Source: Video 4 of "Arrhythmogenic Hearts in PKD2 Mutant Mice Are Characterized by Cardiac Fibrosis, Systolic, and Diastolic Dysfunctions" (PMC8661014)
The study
The authors examine how loss of Pkd2, the gene for polycystin-2 (a calcium-permeable cation channel mutated in polycystic kidney disease), affects heart structure and function in mice. They also study calcium and contraction in cultured heart muscle cells.

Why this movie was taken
To check Pkd2 shRNA knockdown experiments in cells from a complete Pkd2 knockout. Cardiomyocytes were cultured from dissected Pkd2-/- mouse hearts and loaded with Fura-2AM, a calcium dye measured by comparing excitation at 340 nm (bound) and 380 nm (free), at 37 °C. It is a single-panel pseudocolour view: purple is low calcium, blue-green intermediate, yellow-red high. The meaning of the black and pale lilac pixels is not stated. Video 3 is the Pkd2+/- companion. The identification rests on file number and colour scale; no genotype label is visible in the two frames seen. The legend mentions a seconds:milliseconds clock, but none is visible in those frames, nor a scale bar; frame interval unknown.

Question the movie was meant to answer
How does intracellular calcium behave over time in cultured cardiomyocytes lacking Pkd2, compared with Pkd2+/- cells?

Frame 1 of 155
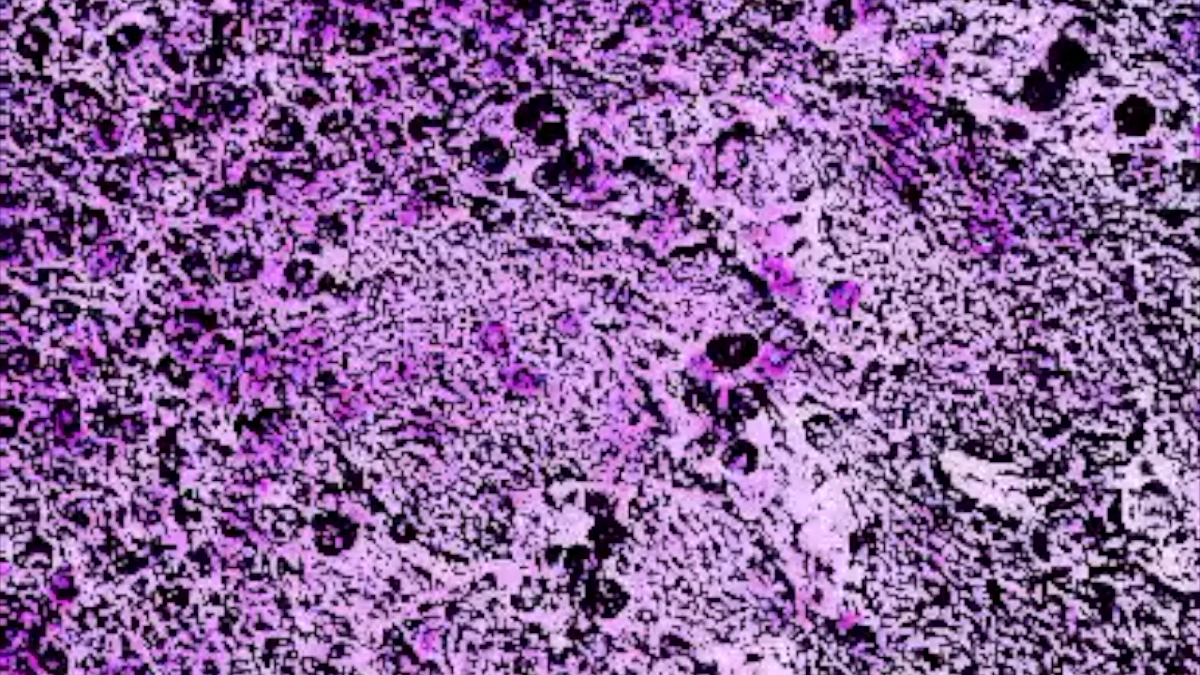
These are heart muscle cells cultured from a mouse heart, apparently a Pkd2-/- one, so they should lack polycystin-2. Mice without Pkd2 die in mid-gestation [PMC2940908], so the cells are probably embryonic. Polycystin-2 is a calcium-permeable channel of the endoplasmic reticulum and primary cilia, and in heart muscle it appears to regulate release through ryanodine receptors [PMC4833351]. In a beat, depolarisation opens L-type calcium channels, the small influx triggers ryanodine receptors to empty the sarcoplasmic reticulum, and the calcium binds troponin so the myofilaments contract. Embryonic mouse cardiomyocytes already depend on this store [PMC5789715]. SERCA and the sodium-calcium exchanger then clear the calcium, and gap junctions can let touching cells fire together. The experiment asks whether cells without polycystin-2 still hold calcium low at rest and still produce these transients, with Fura-2's 340/380 ratio reporting cytosolic calcium.

The culture now appears to be at low calcium: wherever the ratio can be read it lies at the low end of the scale, and no cell stands out at intermediate or high levels. Cells appear densely packed, with rounded bodies, probably loosely attached or dying cells, over a flatter layer. Many pixels fall in classes the scale does not define, so they cannot be read as calcium. One frame cannot separate quiescent cells from beating cells caught between transients.

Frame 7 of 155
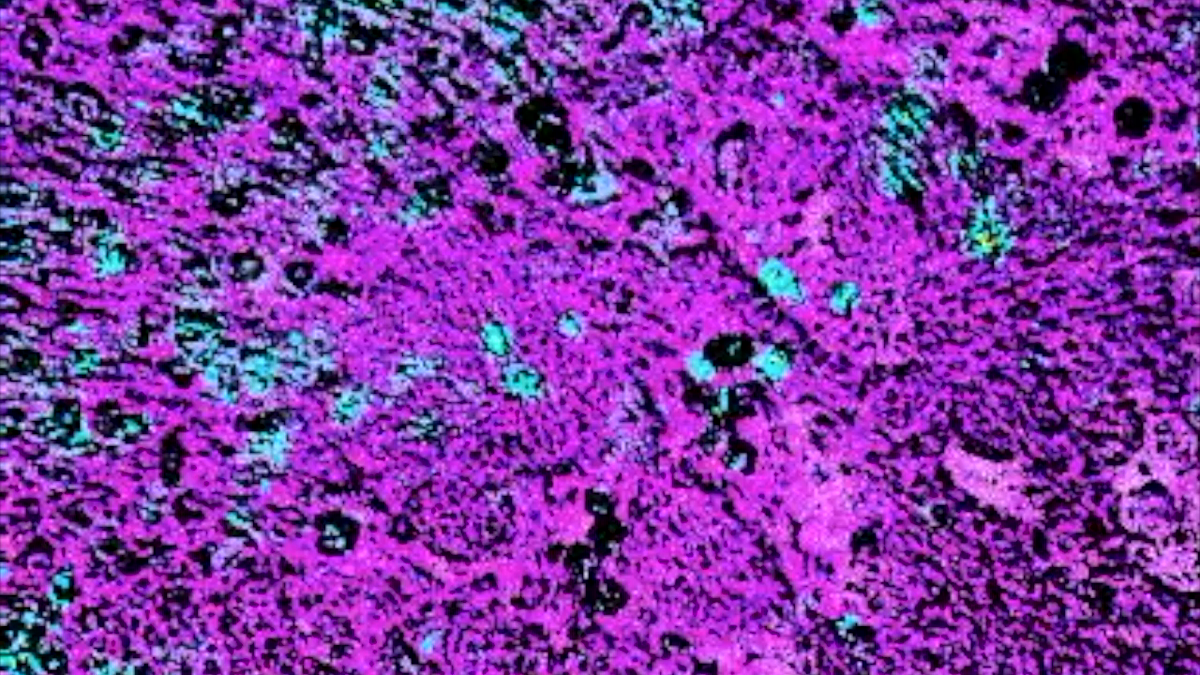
The culture has left rest: cytosolic calcium rises across much of the cell layer in one step, as expected if an action potential passed through gap-junction-coupled cardiomyocytes and triggered release from the sarcoplasmic reticulum. Scattered cells and patches reach the intermediate range by frame 7, with a small spot higher still, while the surrounding layer, including smooth areas, moves into the readable low range. The first six frames show one held image, so they do not establish how long the cells had rested. If this is a transient, these cells can still raise calcium without polycystin-2, though its size and recovery remain unknown.

Rounded bodies on the most active side are also shifted slightly from their earlier positions while those elsewhere move less, so that tissue is probably shortening as calcium rises. The strongest responders largely coincide with cells that already read slightly higher at rest, perhaps reflecting better dye loading or greater calcium stores. Several dark rounded bodies did not change, consistent with dead or unloaded cells. A ratio offset, or movement between the two excitations, could contribute; a return to baseline and repetition would favour beating.

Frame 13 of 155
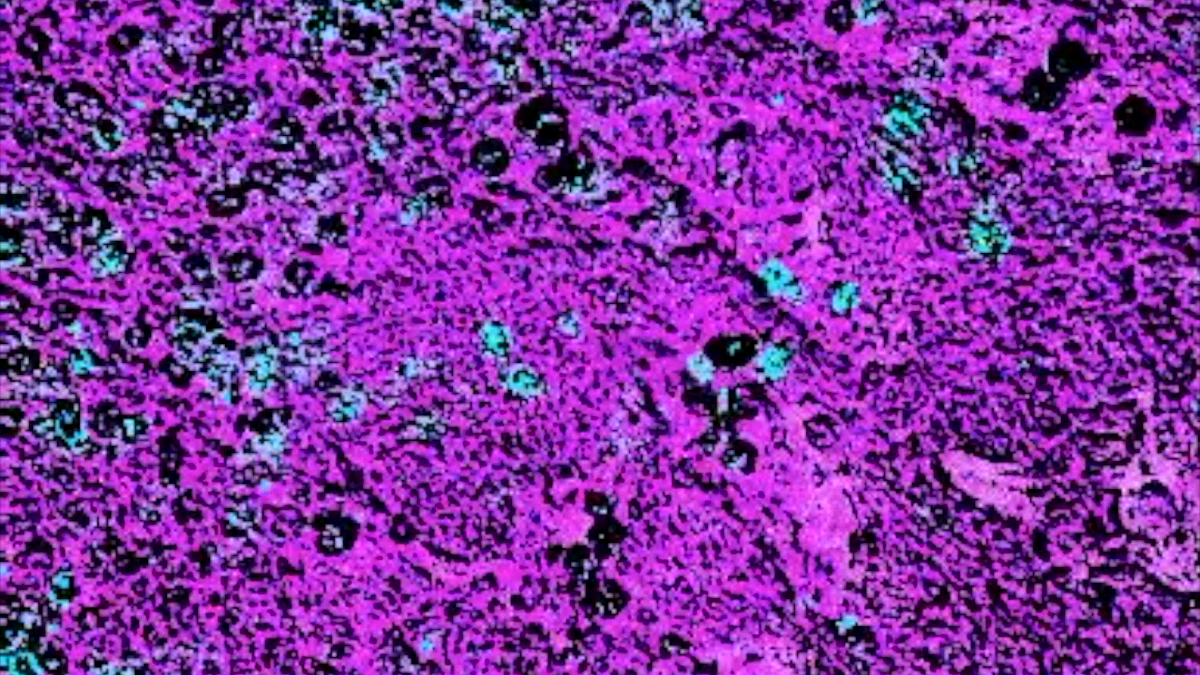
The culture is now coming down from the rise: cytosolic calcium falls across the layer, as expected when SERCA returns calcium to the sarcoplasmic reticulum and the sodium-calcium exchanger expels the rest. Recovery is only partial. The strongest responders stay in the intermediate range but cover about half the area, the one cell with a small higher spot has lost most of it, and the surrounding layer stays in the readable low range rather than returning to the paler state of frame 1. Calcium has therefore probably not reached its resting level. A shared rise and fall fits a coupled beat better than a fixed ratio offset, and suggests that cells without polycystin-2 can still clear calcium.

The fine directional streaking on the more active side also fades, and displaced bodies move most of the way back, as cells that shortened now relax. Movement between the two excitations may have added to the earlier rise. Frames 7 to 12 appear to show one ratio image repeatedly, so the hold is not a true plateau.

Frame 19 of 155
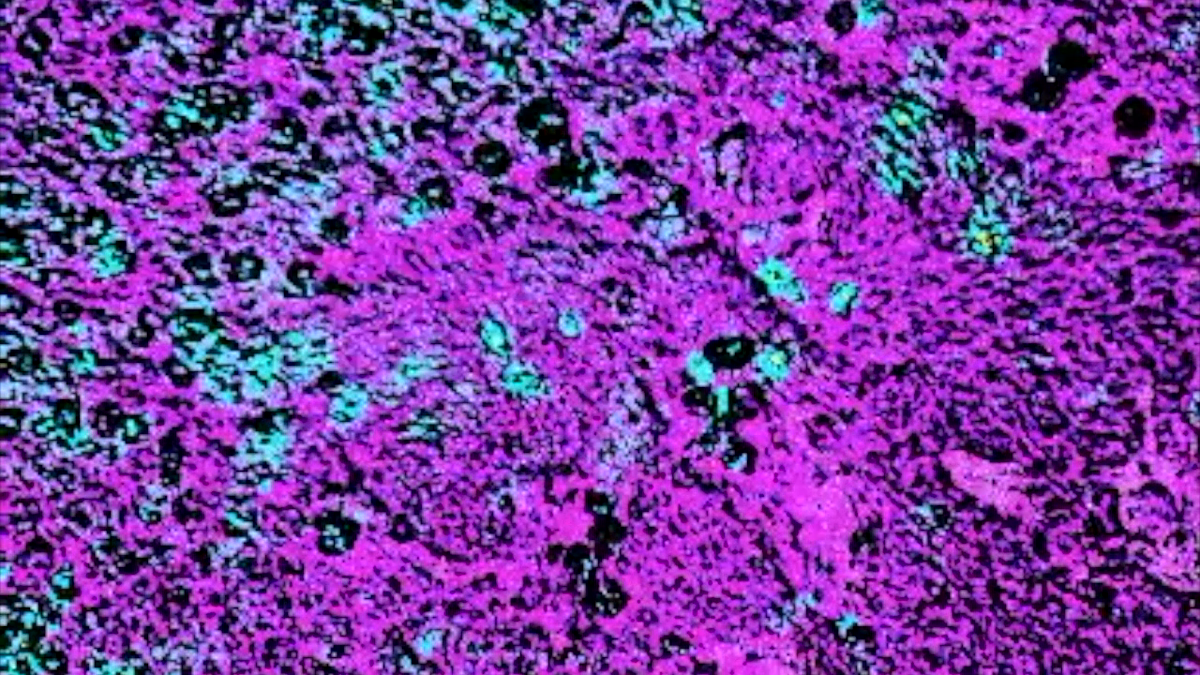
The culture has fired again: cytosolic calcium rises in many cells together, most strongly in the patches that still held intermediate calcium after the last fall. Those patches widen, and a few small spots go higher in the brightest clusters, while the dark rounded bodies stay unresponsive. A rise, partial fall and second rise in the same cells favours repeated beating over a fixed ratio offset, probably spontaneous action potentials spreading through gap junctions and triggering sarcoplasmic reticulum release. Cells lacking polycystin-2 would therefore seem able to refill their stores enough to release again.

The oriented streaking returns with the rise, so the cells are probably shortening too, and movement between the two excitations may again add to the apparent signal. The layer holds virtually still and then changes in one step, strengthening the suspicion that each ratio image is repeated. With sampling this sparse, beat rate, peak and decay cannot be read, and whole beats may be missed.

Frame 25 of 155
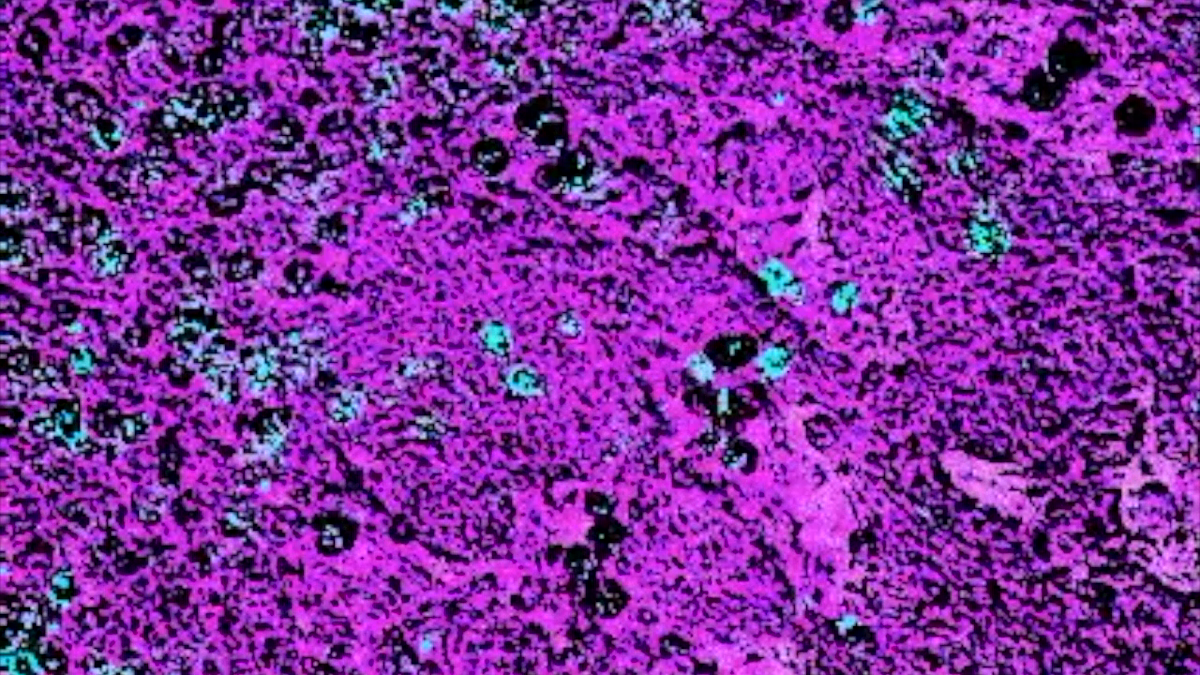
The culture is relaxing from its second rise: cytosolic calcium falls again across the layer, presumably as SERCA refills the sarcoplasmic reticulum and the sodium-calcium exchanger removes the rest. The broad responsive patches thin to scattered intermediate pixels and the few higher spots disappear. Two rises, each followed by a fall, strengthen the case for repeated beating, and suggest that calcium removal in these apparently polycystin-2-lacking cells works on successive beats.

Recovery is uneven. Several compact cells lose area but stay intermediate while neighbouring patches drop further. They read low at frame 1, so a fixed dye offset is unlikely; they probably clear calcium slowly and are caught before full relaxation. Being thicker, they may also be less diluted by background light and so read higher. The streaking fades too, rounded bodies return to their positions, and one bright cell that looked drawn out now looks rounder. That fits shortening tissue coming to rest, but movement between excitations may also have inflated part of the rise.

The layer was essentially unchanged until one abrupt step, so the fall's true speed is hidden and slowed clearance cannot be judged.

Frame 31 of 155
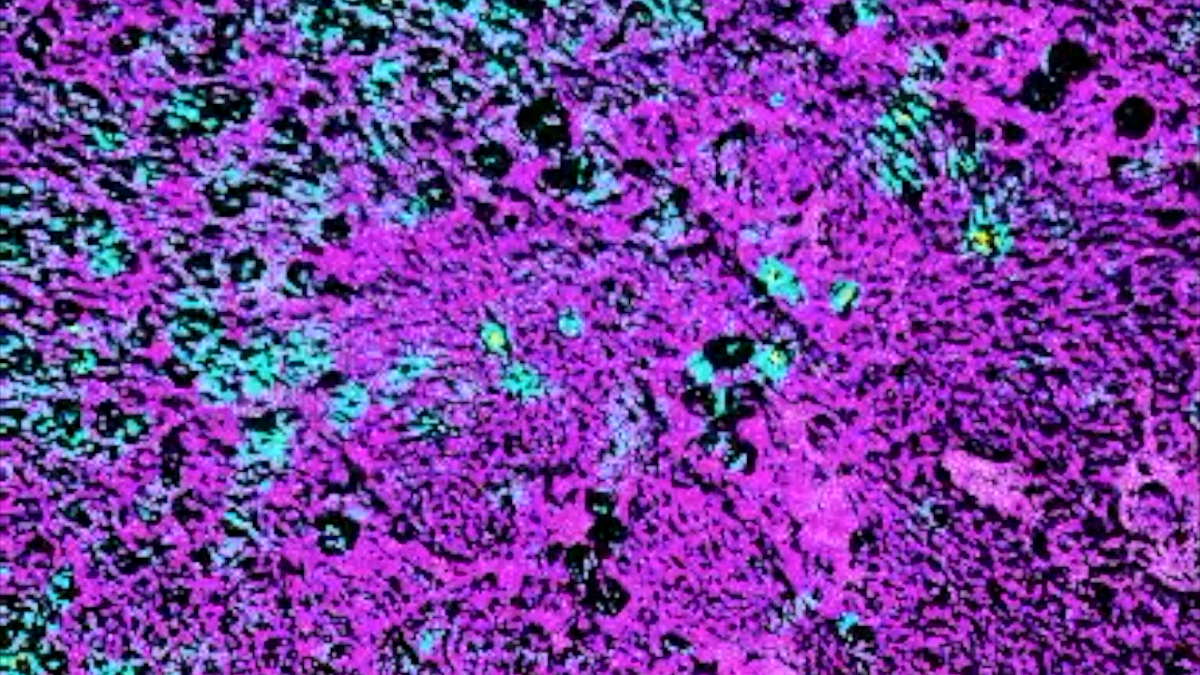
The culture has fired a third time: cytosolic calcium rises together in the same responsive patches, which widen again into the intermediate range, while the dark rounded bodies stay dark. Regular return to the same cells points to spontaneous, probably gap-junction-coupled beating, with stores refilled between releases despite the presumed loss of polycystin-2.

Several compact cells that stayed intermediate during the last fall now climb further, with small spots reaching the higher range. They probably had not finished clearing calcium and add a new transient on top. One again looks drawn out as streaking returns around it, so neighbours may be pulling it, and motion between excitations may exaggerate its peak. Rounded bodies on the active side are displaced further than in the first two beats, as expected if the tissue shortens more.

The layer was held essentially unchanged, then rose in a single step. High and low states now alternate between successive held images, so the true beat rate could be faster than it appears, and this rise cannot be timed.

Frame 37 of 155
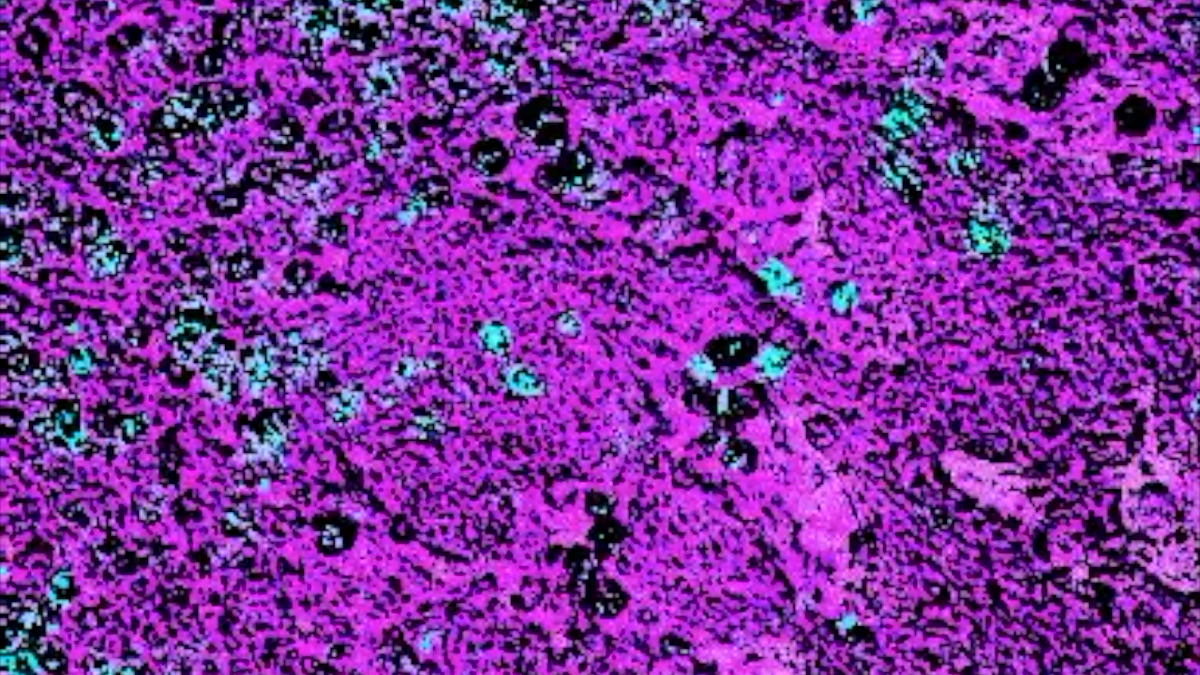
The culture is relaxing from its third rise: cytosolic calcium falls in the responsive patches, which thin to scattered intermediate pixels, presumably as SERCA and the sodium-calcium exchanger clear it. Three rises, each followed by a fall, make repeated beating the best reading, so presumed loss of polycystin-2 has not abolished the cycle.

The compact cells lose their higher spots but remain intermediate. All read low before the first beat, so this raised between-beat level is probably calcium not yet cleared rather than a fixed dye offset. The drawn-out cell rounds up again as the streaking around it fades, so its shape follows the beat and it is probably stretched by its neighbours.

Streaking also eases in parts of the layer that stayed low throughout. Those cells may have transients confined to the lowest colour class, or may be non-muscle cells pulled passively. The fall again comes in one step after a held image, so clearance rate remains unreadable.

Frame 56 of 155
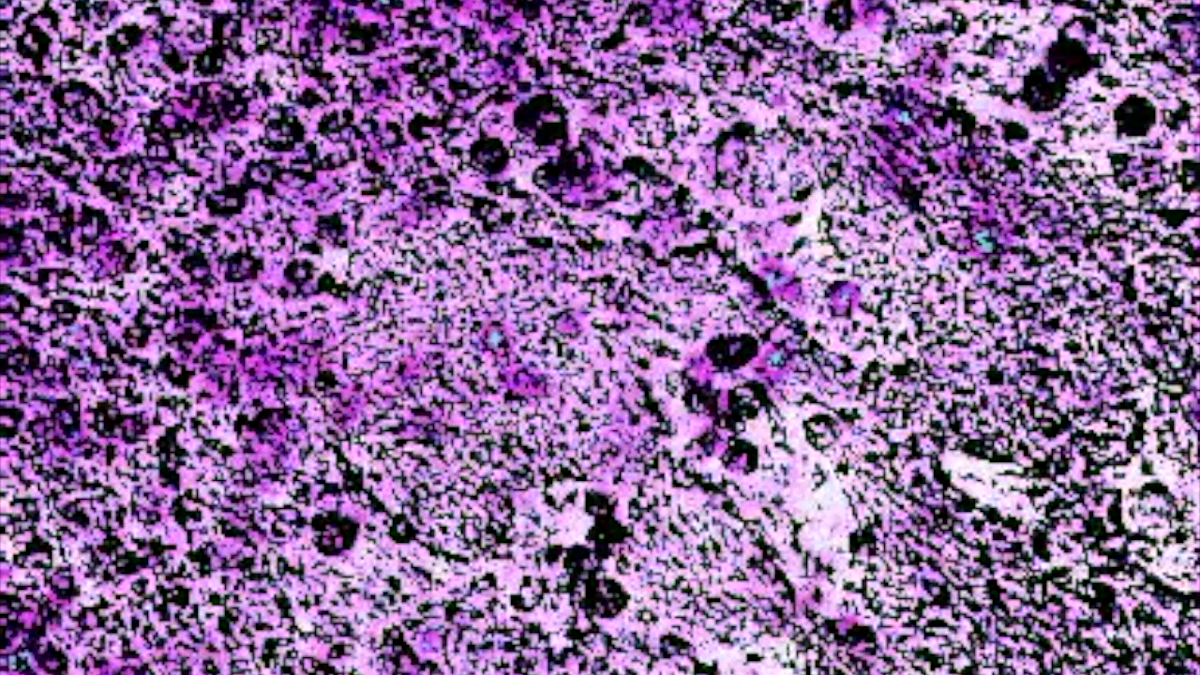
The culture pauses and its calcium sinks towards the resting level of frame 1. The expected next rise does not come. Instead the ratio falls in three successive steps: responsive patches lose their intermediate signal, compact cells shrink to specks, and by frame 56 much of the layer has moved from the readable low range into the undefined pale class. That order places pale below the low range, though the scale does not say so. SERCA and the sodium-calcium exchanger, given time without a new release, probably finish the clearance that each earlier beat interrupted. The level seen between beats was then incomplete relaxation, and the compact cells' raised level was mostly part of it. Cells presumed to lack polycystin-2 can therefore return calcium close to rest.

The drop also reaches smooth areas that never read intermediate. They brightened with the first beat, so they may carry out-of-focus light from beating neighbours or small transients of their own, but a general shift in ratio could add to the last step.

The tissue looks mechanically quiet. Oriented streaking stays at its resting level and rounded bodies hold their positions, so none of these images catches a contraction, although beats between them could be missed.

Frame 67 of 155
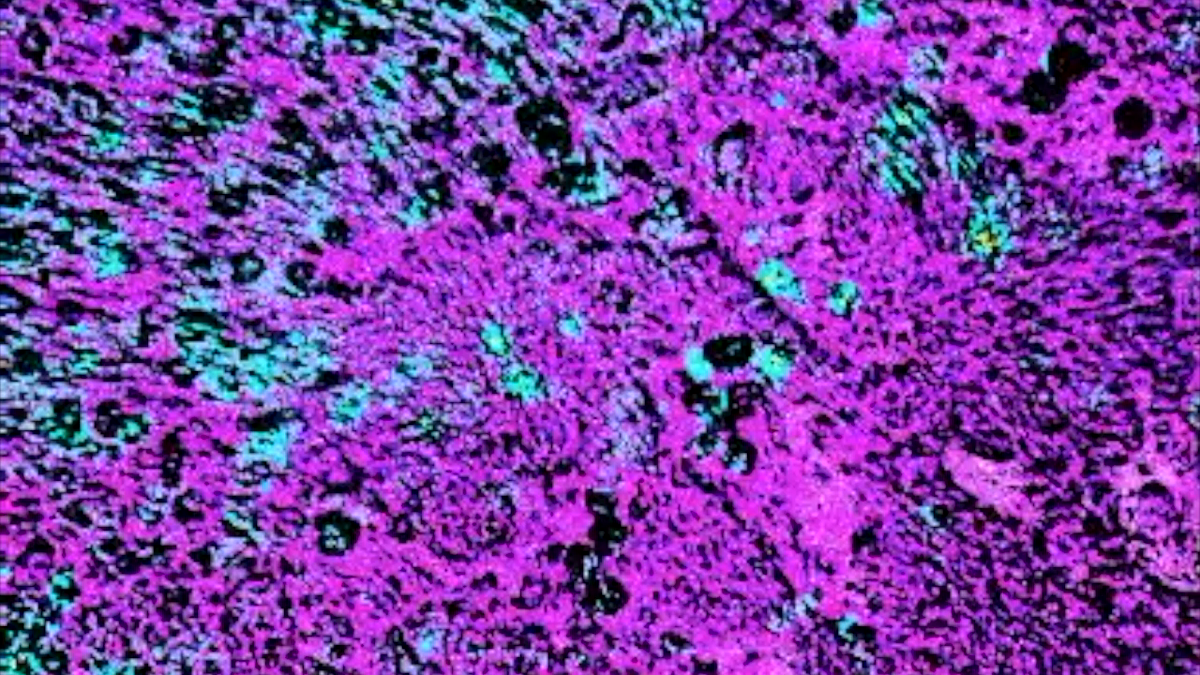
The culture fires again after the pause: cytosolic calcium jumps in the familiar responsive patches and compact cells, probably as a shared action potential triggers sarcoplasmic reticulum release. One compact cell reaches the higher range, while most dark rounded bodies stay dark. These apparently polycystin-2-lacking cells can therefore still produce a strong transient after a low phase.

Before this, the ratio had already crept partway back everywhere, with much of the layer returning from the pale class to the readable low range. No streaking or displacement came with that step, so it was not an image of a contraction. It could be the tail of a beat missed between images, a slow leak of calcium before firing, or a general offset in the ratio; its spread into smooth areas means an offset cannot be excluded.

With the sharp rise, coarse oriented streaking returns and rounded bodies on the most active side are pulled from their resting positions. This is movement of the tissue itself, so the cells really are shortening, although movement between the two excitations probably exaggerates some of the calcium signal.

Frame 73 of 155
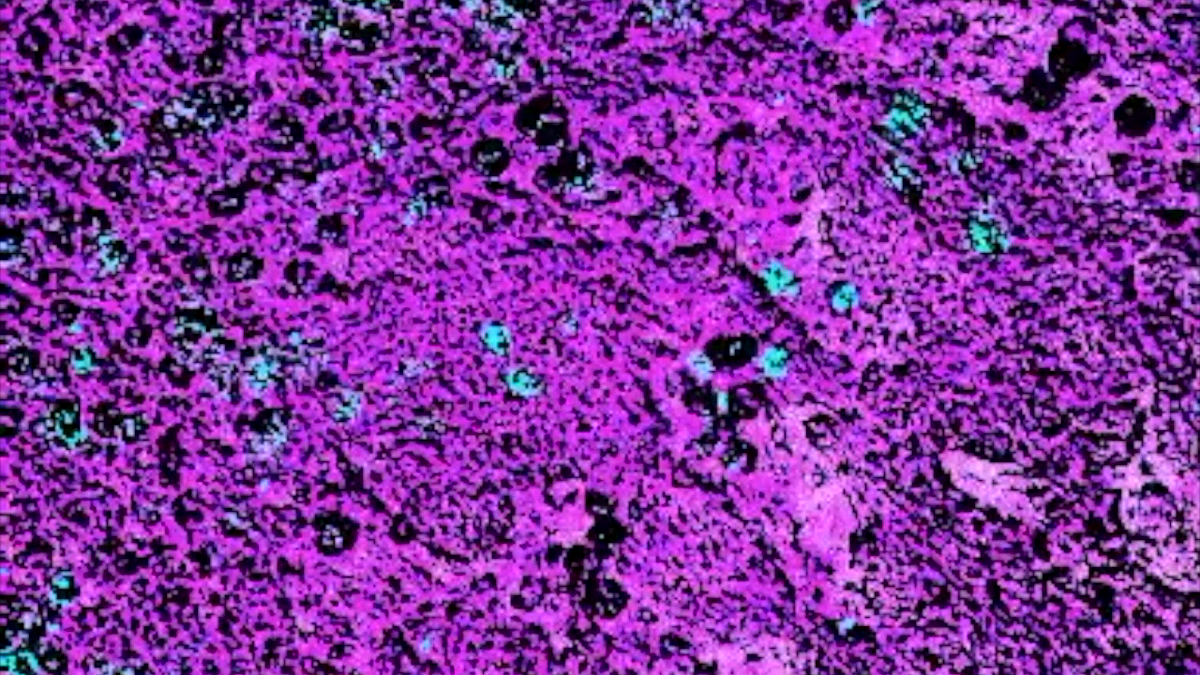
The culture relaxes from its latest beat: cytosolic calcium drops across the most active side, presumably as SERCA and the sodium-calcium exchanger clear it. Broad responsive patches shrink to scattered intermediate pixels around a few cells, so even this strong release is followed by removal in cells presumed to lack polycystin-2.

As calcium falls, the coarse oriented streaking there gives way to fine mottling without direction, and displaced bodies return to place. That ties the streaks closely to the beat and supports cells shortening, then coming to rest; some of the lost signal is therefore probably lost motion.

The compact cells lag: the highest spots vanish and their bright areas shrink, yet several stay clearly intermediate while the patches collapse. They were almost dark in the preceding pause, so incomplete clearance fits better than a fixed dye offset.

Most of the layer settles in the readable low range, with pale areas spreading modestly in smooth regions. The deep drop at frame 56 therefore needed a longer stretch without a visible beat, not just the end of one.

